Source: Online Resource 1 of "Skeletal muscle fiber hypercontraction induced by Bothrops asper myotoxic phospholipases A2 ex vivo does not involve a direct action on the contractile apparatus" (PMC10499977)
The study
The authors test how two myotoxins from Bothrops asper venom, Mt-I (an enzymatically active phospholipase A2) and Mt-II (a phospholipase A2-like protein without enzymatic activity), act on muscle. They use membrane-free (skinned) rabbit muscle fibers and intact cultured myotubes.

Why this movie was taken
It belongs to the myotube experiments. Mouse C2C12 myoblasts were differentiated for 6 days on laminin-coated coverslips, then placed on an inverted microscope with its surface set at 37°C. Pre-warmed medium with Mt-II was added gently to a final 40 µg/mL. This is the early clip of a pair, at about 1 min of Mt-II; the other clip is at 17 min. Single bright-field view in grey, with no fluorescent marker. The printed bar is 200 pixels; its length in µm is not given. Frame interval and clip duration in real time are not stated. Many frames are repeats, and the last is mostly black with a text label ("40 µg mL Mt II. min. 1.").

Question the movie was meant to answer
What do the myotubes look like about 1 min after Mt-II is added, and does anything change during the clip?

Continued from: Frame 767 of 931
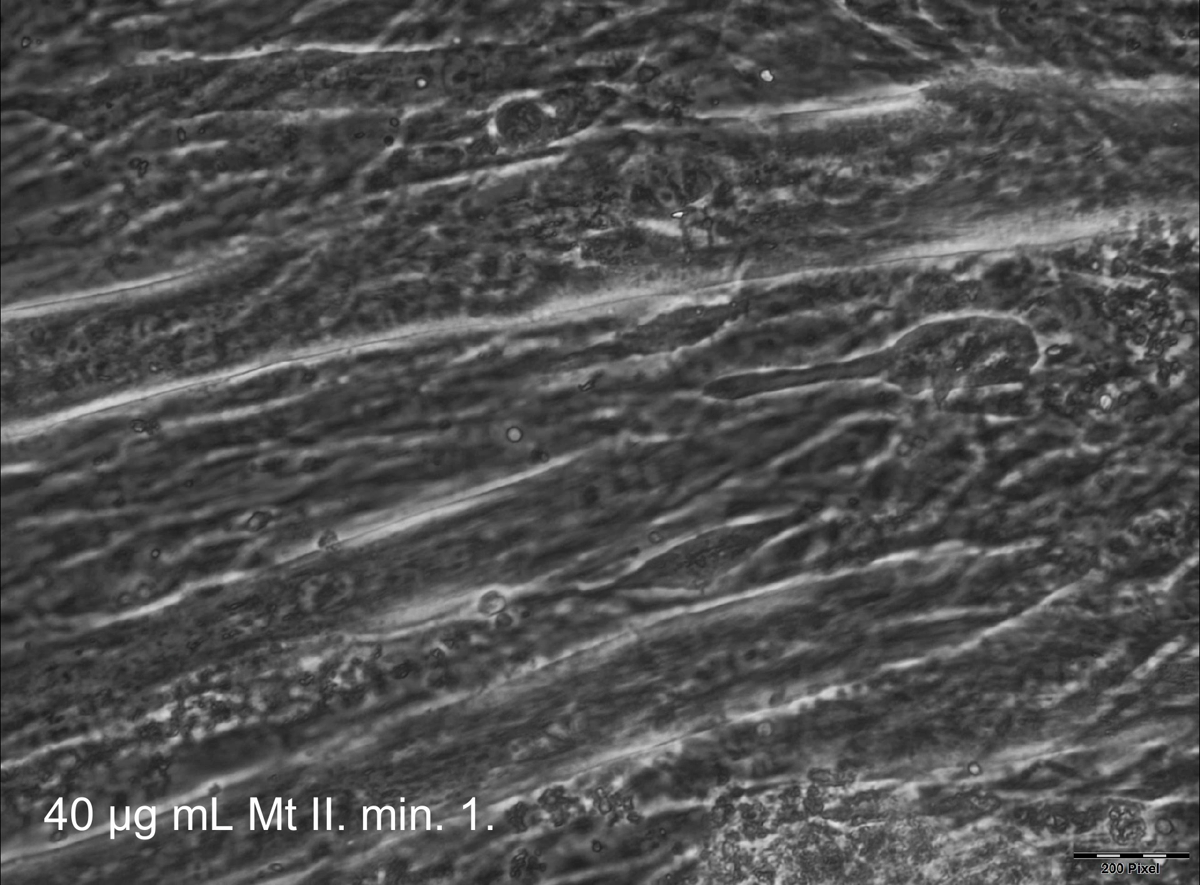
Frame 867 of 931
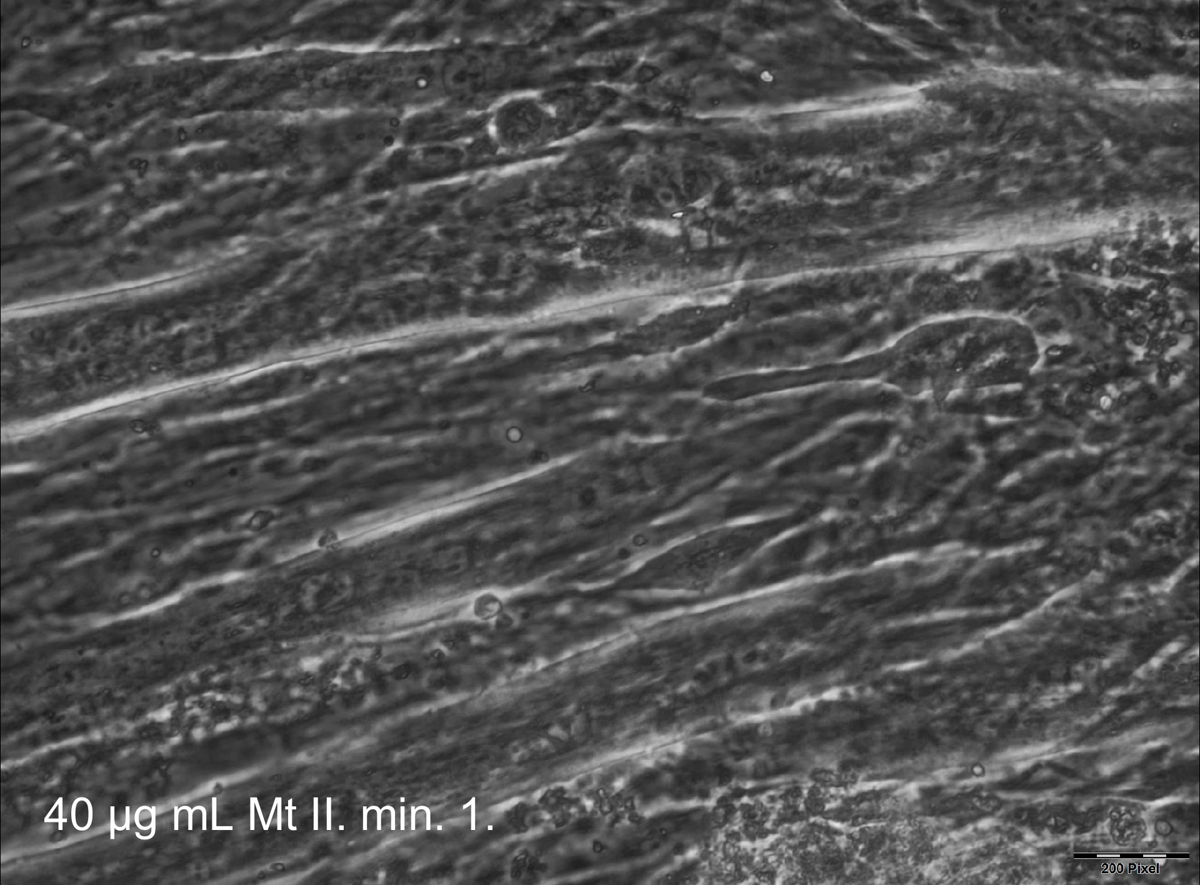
The myotubes did not visibly change: they stay extended and anchored, so Mt-II still has not driven contracture or swelling. The broad myotube keeps its width and the club-shaped cell both its ends, while the beaded patch and the granular area at the lower edge do not spread. The row of probable nuclei in the lower myotube gains and loses contrast several times without rearranging, again from compression of faint detail rather than condensation.

In other work on cultured cells, Mt-II first releases Ca2+ from internal stores, then causes K+ and ATP release, purinergic signalling and finally massive Ca2+ entry [PMC6045611]. An early response could therefore be under way before the sarcolemma leaks badly. C2C12 myotubes in ordinary culture also often have poorly developed sarcomeres and contract weakly [PMC4650824], which could let Ca2+ rise with little visible shortening.

The particle beside the spindle-shaped cell and the dark spot near it both drift farther than the rounded body, as expected if the latter drags on the surface.

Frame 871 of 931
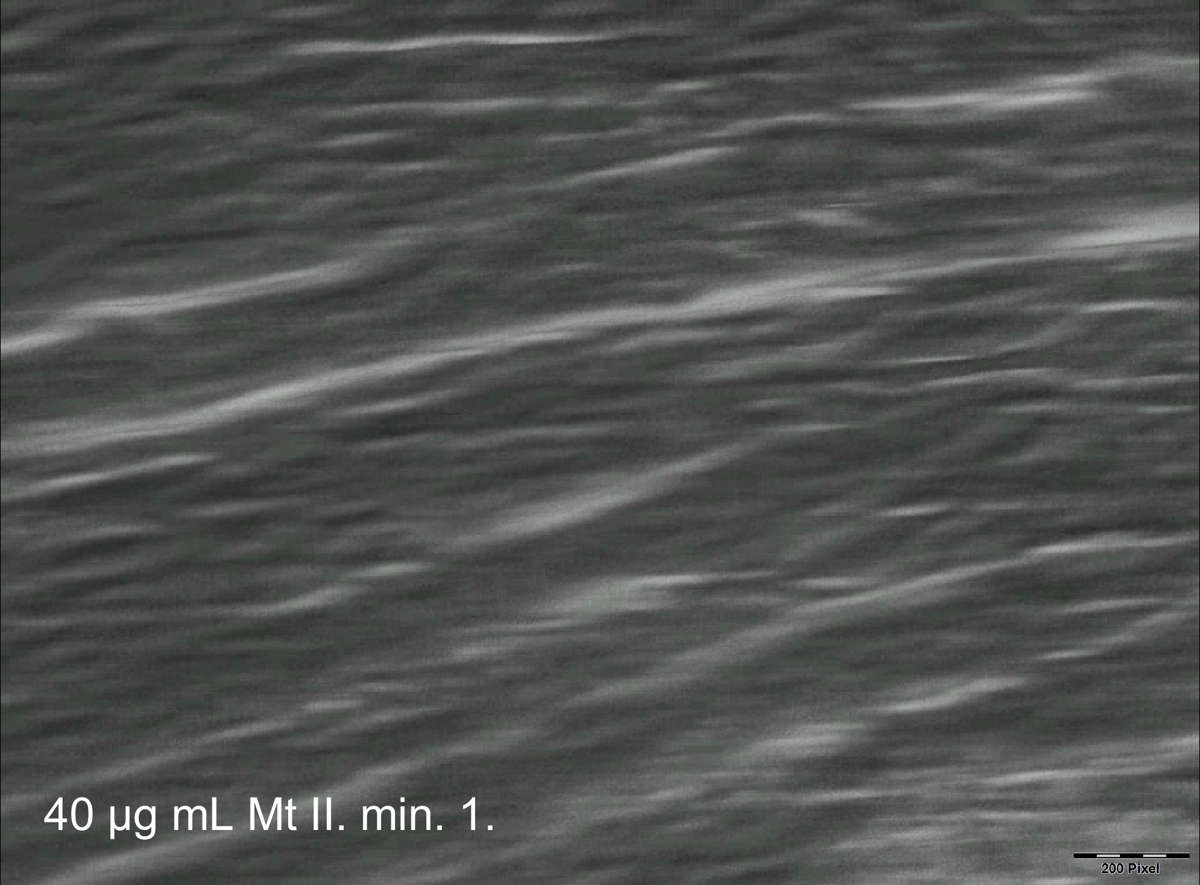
The myotubes show no sign of contracting here. Their long borders, from the thin one at the upper edge to the broad myotube and those below it, are displaced together by roughly the same distance and stay parallel, so the stage is being moved again. Contracture driven by Ca2+ entry would instead bend or shorten individual cells, change the gaps between them and pull ends off the laminin, and it would be unlikely to carry the whole culture along together.

The club-shaped cell, the granular cytoplasm, the probable nuclei and the rounded body are all lost, but they smear along the direction of travel, as motion blur would do. Their disappearance cannot be read as lysis, loss of cell contents or detachment. Blebs or fine membrane damage could not be seen in this frame, so it adds nothing for or against an early Mt-II leak.

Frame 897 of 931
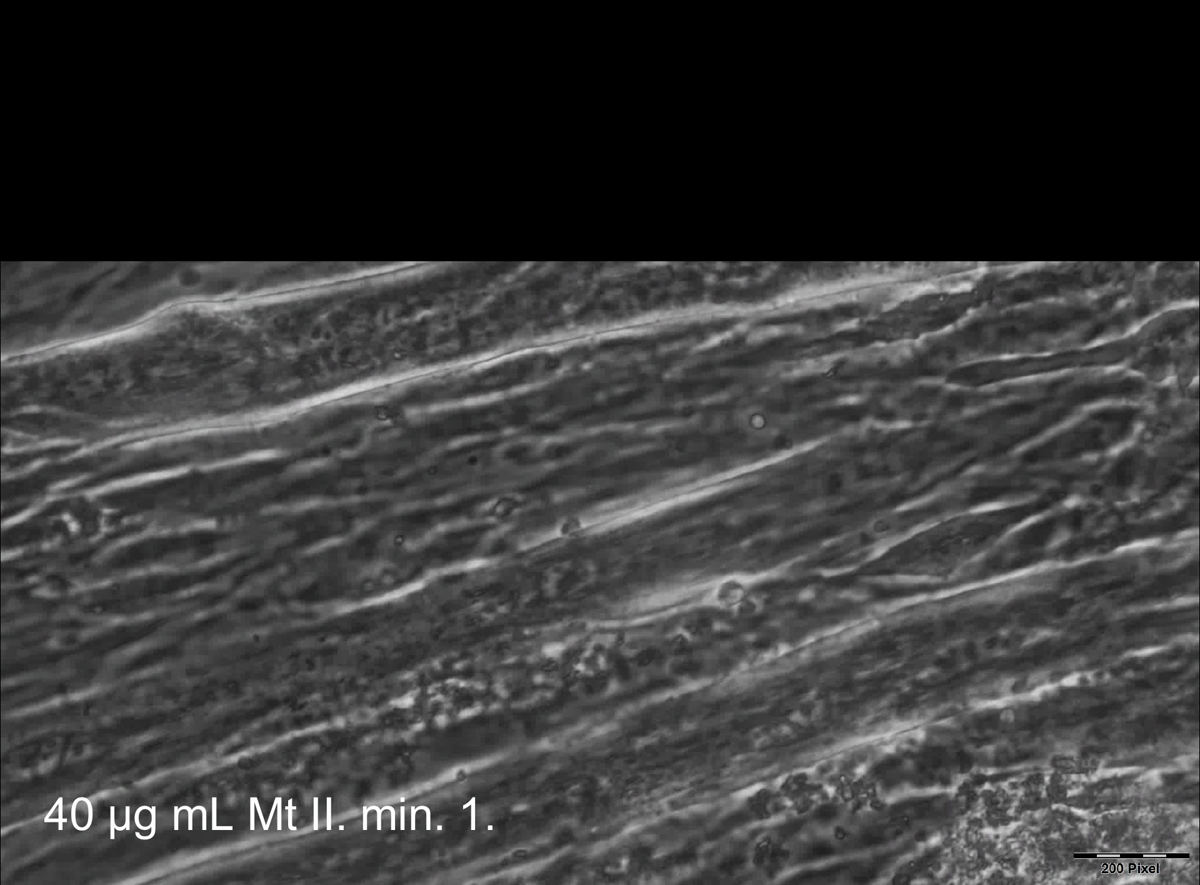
The myotubes come out of the stage movement still extended, aligned and attached, so Mt-II has not produced visible contracture by the end of this minute-1 clip. The move carries the view back over the cells seen at the start, which allows a direct comparison: the broad myotube has the same course, width and borders, and landmarks along and between the cells keep their spacing, with an overall length change of less than about 0.1%. The slender, blunt tip of the club-shaped cell is also intact, although its rounded end is now out of view. The contents lost from view during the move were therefore smeared rather than lysed.

The coarse beads along the lower myotubes and the granular patch in the lower corner are the same structures seen before the move, not new damage. They have not grown or spread, so they cannot be credited to Mt-II, although damage before the clip remains possible.

Once the field settles, even loose-looking bodies stop, and the image is probably held during the closing transition that covers the upper cells, so the final stillness is weak evidence. A small Ca2+ leak remains untested.

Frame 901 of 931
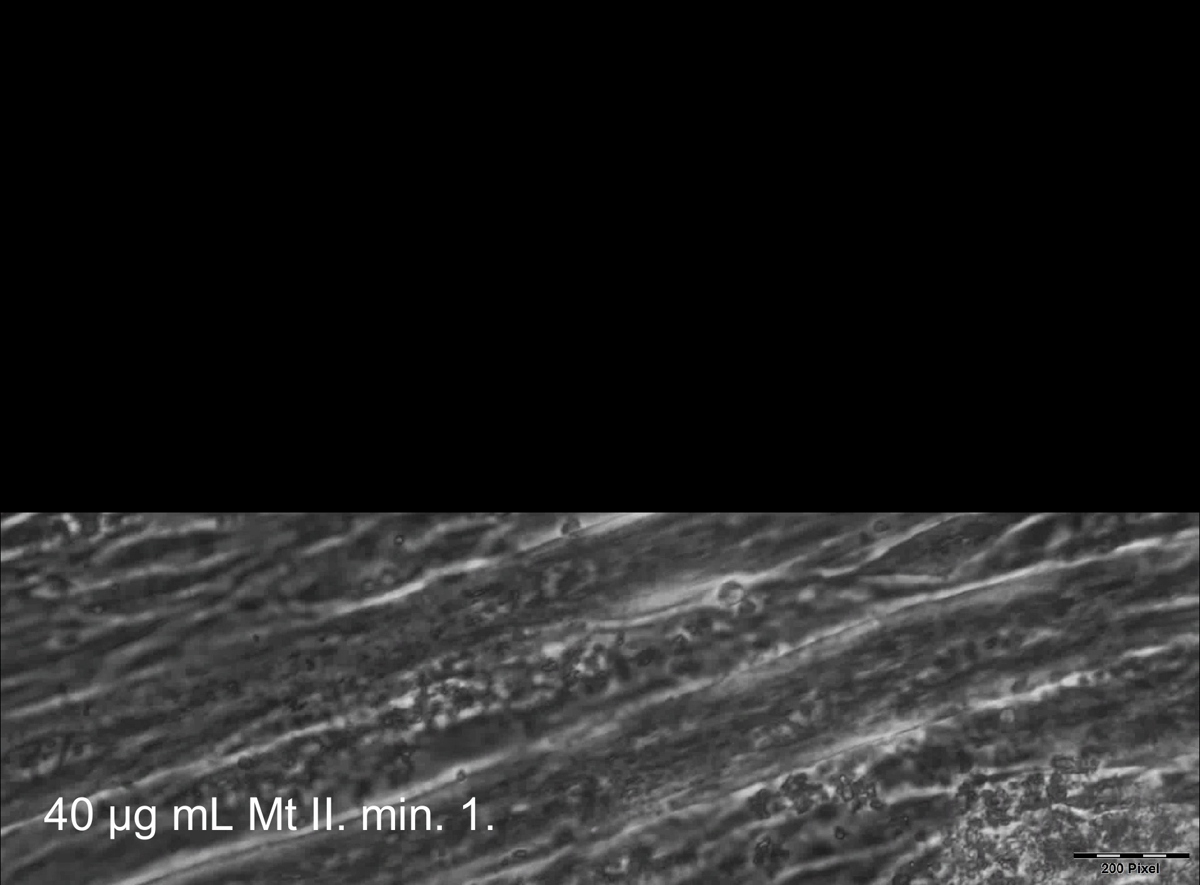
The myotubes did not visibly change. Those still in view keep the same borders, spacing and attachments, with no shortening, swelling or new blebs. The broad myotube disappears only because the closing transition covers it, so its loss says nothing about lysis or detachment.

The row of coarse beads along the lower myotubes and the granular patch in the corner keep their pattern, and even loose-looking specks stay exactly in place. Because such specks drifted earlier in the clip, this complete stillness suggests a held image, so these last frames add no independent evidence that the cells are stable.

The conclusion therefore rests on the earlier live frames: at about 1 min of Mt-II, the myotubes keep their gross shape and anchorage. Toxin binding, or a Ca2+ leak too small or too well buffered to drive the myofilaments, would be invisible here. The clip at 17 min is the place to look for delayed damage.

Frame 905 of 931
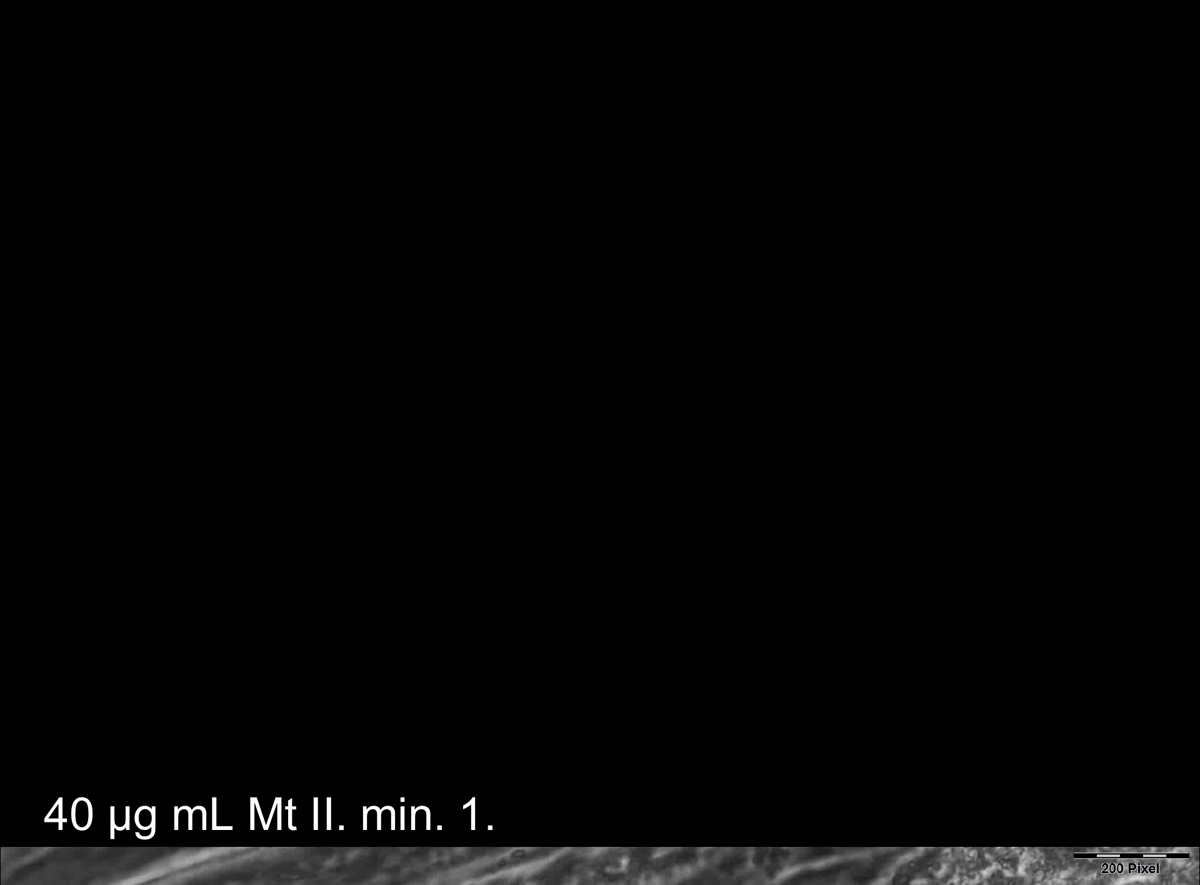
The myotubes show no change of their own here: the closing transition covers nearly all of them, and while the lower ones remain in view, their borders, the coarse beads beside them and the granular patch keep the same shape and spacing. The cells are therefore lost from view, not lysed or pulled off the laminin.

Only a thin strip of the lowest myotubes and part of the granular patch remain, apparently on a held image, so this interval neither supports nor weakens an early Mt-II effect. The beads and granular patch also stay unexplained. Both were in view well before the closing transition without spreading, but neither was seen before Mt-II was added. Vesicles from toxin-damaged sarcolemma therefore cannot be told apart from debris of cells that died earlier. Preserved gross shape at about 1 min still rests on the earlier live frames.

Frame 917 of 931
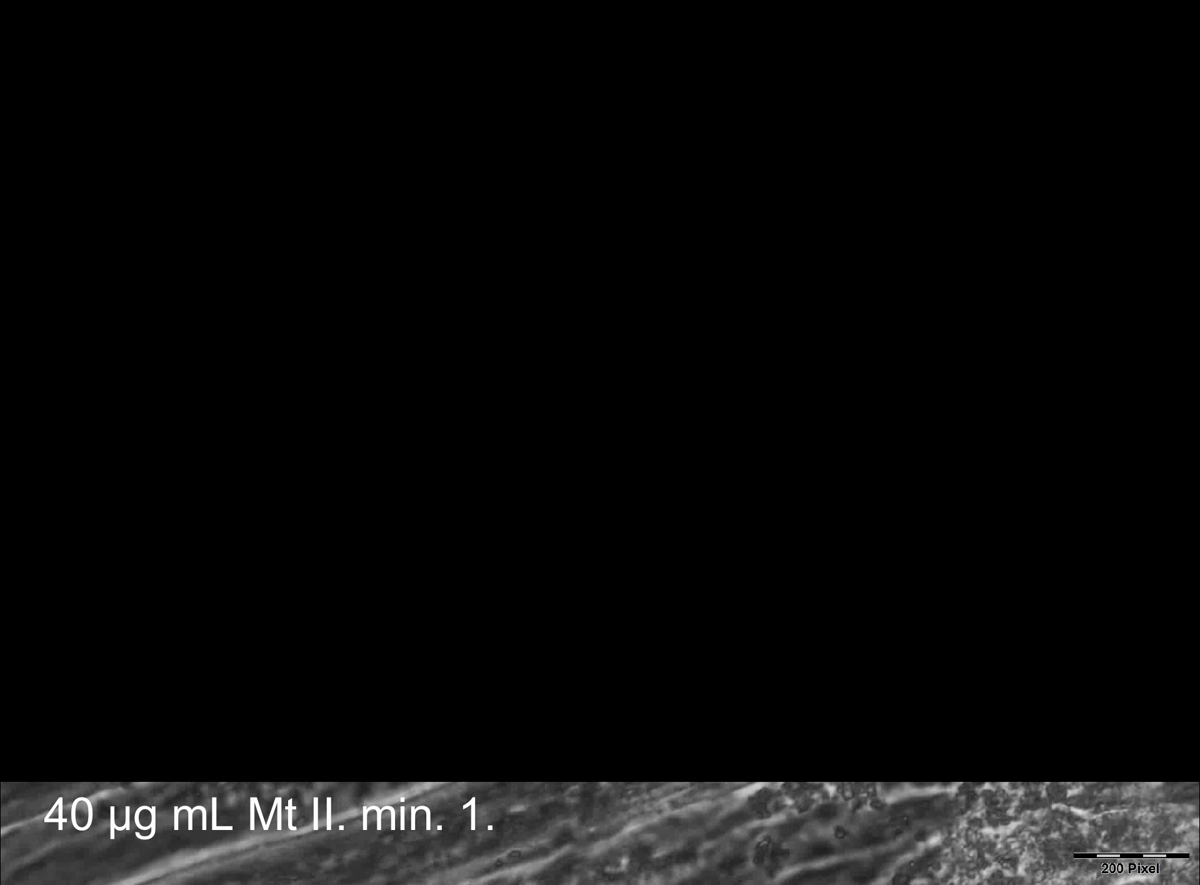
The myotubes did not visibly change. The closing transition briefly draws back, and the lower myotubes it had hidden return with the same parallel borders. The coarse beads beside them and the granular patch in the corner also come back without having spread. This directly confirms that the cells had been covered, not lysed or pulled off the laminin.

The image is probably still held, so the unchanged pattern is not a fresh test of the cells' stability under Mt-II. It also cannot settle whether the beads and granular patch are vesicles shed from damaged sarcolemma or debris from cells that died before the toxin was added. The earlier live frames remain the evidence that gross shape and anchorage are preserved at about 1 min, while toxin binding or a small, compensated Ca2+ leak could have gone unseen.

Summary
C2C12 myotubes form when myoblasts fuse, and the sarcolemma and ion pumps keep their resting Ca2+ low. Actin and myosin shorten the cell when Ca2+ rises, while attachment to laminin resists the pull. In other work, Mt-II first releases Ca2+ from internal stores, then causes K+ and ATP release and finally massive Ca2+ entry [PMC6045611], which can end in hypercontraction and death [PMC11096208].

Here, at about 1 min of Mt-II, the myotubes stayed extended and anchored. From frames 1 to 419 the broad myotube kept its width and borders. The whole field sharpened around frames 253–300, as expected from a focus change. Probable nuclei faded and returned in place at regular intervals while cell borders stayed sharp, which comes from video compression. Around frames 419–433, 483–513, 625–657 and 867–877 the cells moved together, which fits stage movement, not contraction. Between moves, the club-shaped cell kept both ends, and the beaded and granular areas did not clearly spread. By frame 887 the view was back over the first cells, with landmarks at their original spacing. Loose bodies crept past in one direction, probably carried by slow flow. From about frame 885 the image was probably held while the closing transition covered it.

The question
At about 1 min of Mt-II, the myotubes look long, aligned and attached, with continuous borders and granular cytoplasm. I saw no convincing contracture, swelling, detachment or new blebbing. Comparing frames 1 and 887 shows this best for the broad myotube (overall length change below about 0.1%), and frames 437–867 for the club-shaped cell and its neighbours. In the paired 17 min clip, by contrast, some long myotubes shorten into rounded, bright, granular masses while neighbours stay extended. The visible damage is therefore later and uneven between cells.

The movie answers the question clearly for gross shape but only partly for injury. It has no pre-toxin view, untreated control, known time scale or marker of Ca2+ or leakage, so toxin binding or a small leak could be missed.

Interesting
First, beaded and coarsely granular areas lie beside smooth-bordered cells (frames 437–887). The bright granular area at the lower edge resembles the contracted masses of the 17 min clip, so it could be a myotube that had already contracted, or debris from before the toxin. I am confident of the patchiness but not its cause. In other work, mouse myotubes in one field differ widely in how much Mt-II they take up [PMC6045611]. Filming the same field before and after Mt-II, with annexin V, a membrane-impermeant dye and labelled toxin, would separate these.

Second, the myotubes show no visible twitching. They may be quiescent or have immature sarcomeres, in which case stable shape would be a poor sign of low Ca2+. The 17 min clip shows that at least some myotubes under this toxin treatment can shorten strongly, which makes immaturity a weaker explanation for the whole culture. I am moderately sure of the stillness, given the unknown frame timing. Ca2+ imaging with electrical or caffeine stimulation, then α-actinin staining, would test this.

Third, the rounded body looks smooth at first and has internal structure once the field sharpens (from about frame 280). The small dark structure beside it stays fixed on the myotube while the body slides past, so it is not a bleb from the body. Focus therefore explains most of the change, with moderate confidence; whether the body is debris or a dying cell stays open. Z-stacks with DNA and viability dyes, plus untreated cultures, would decide.

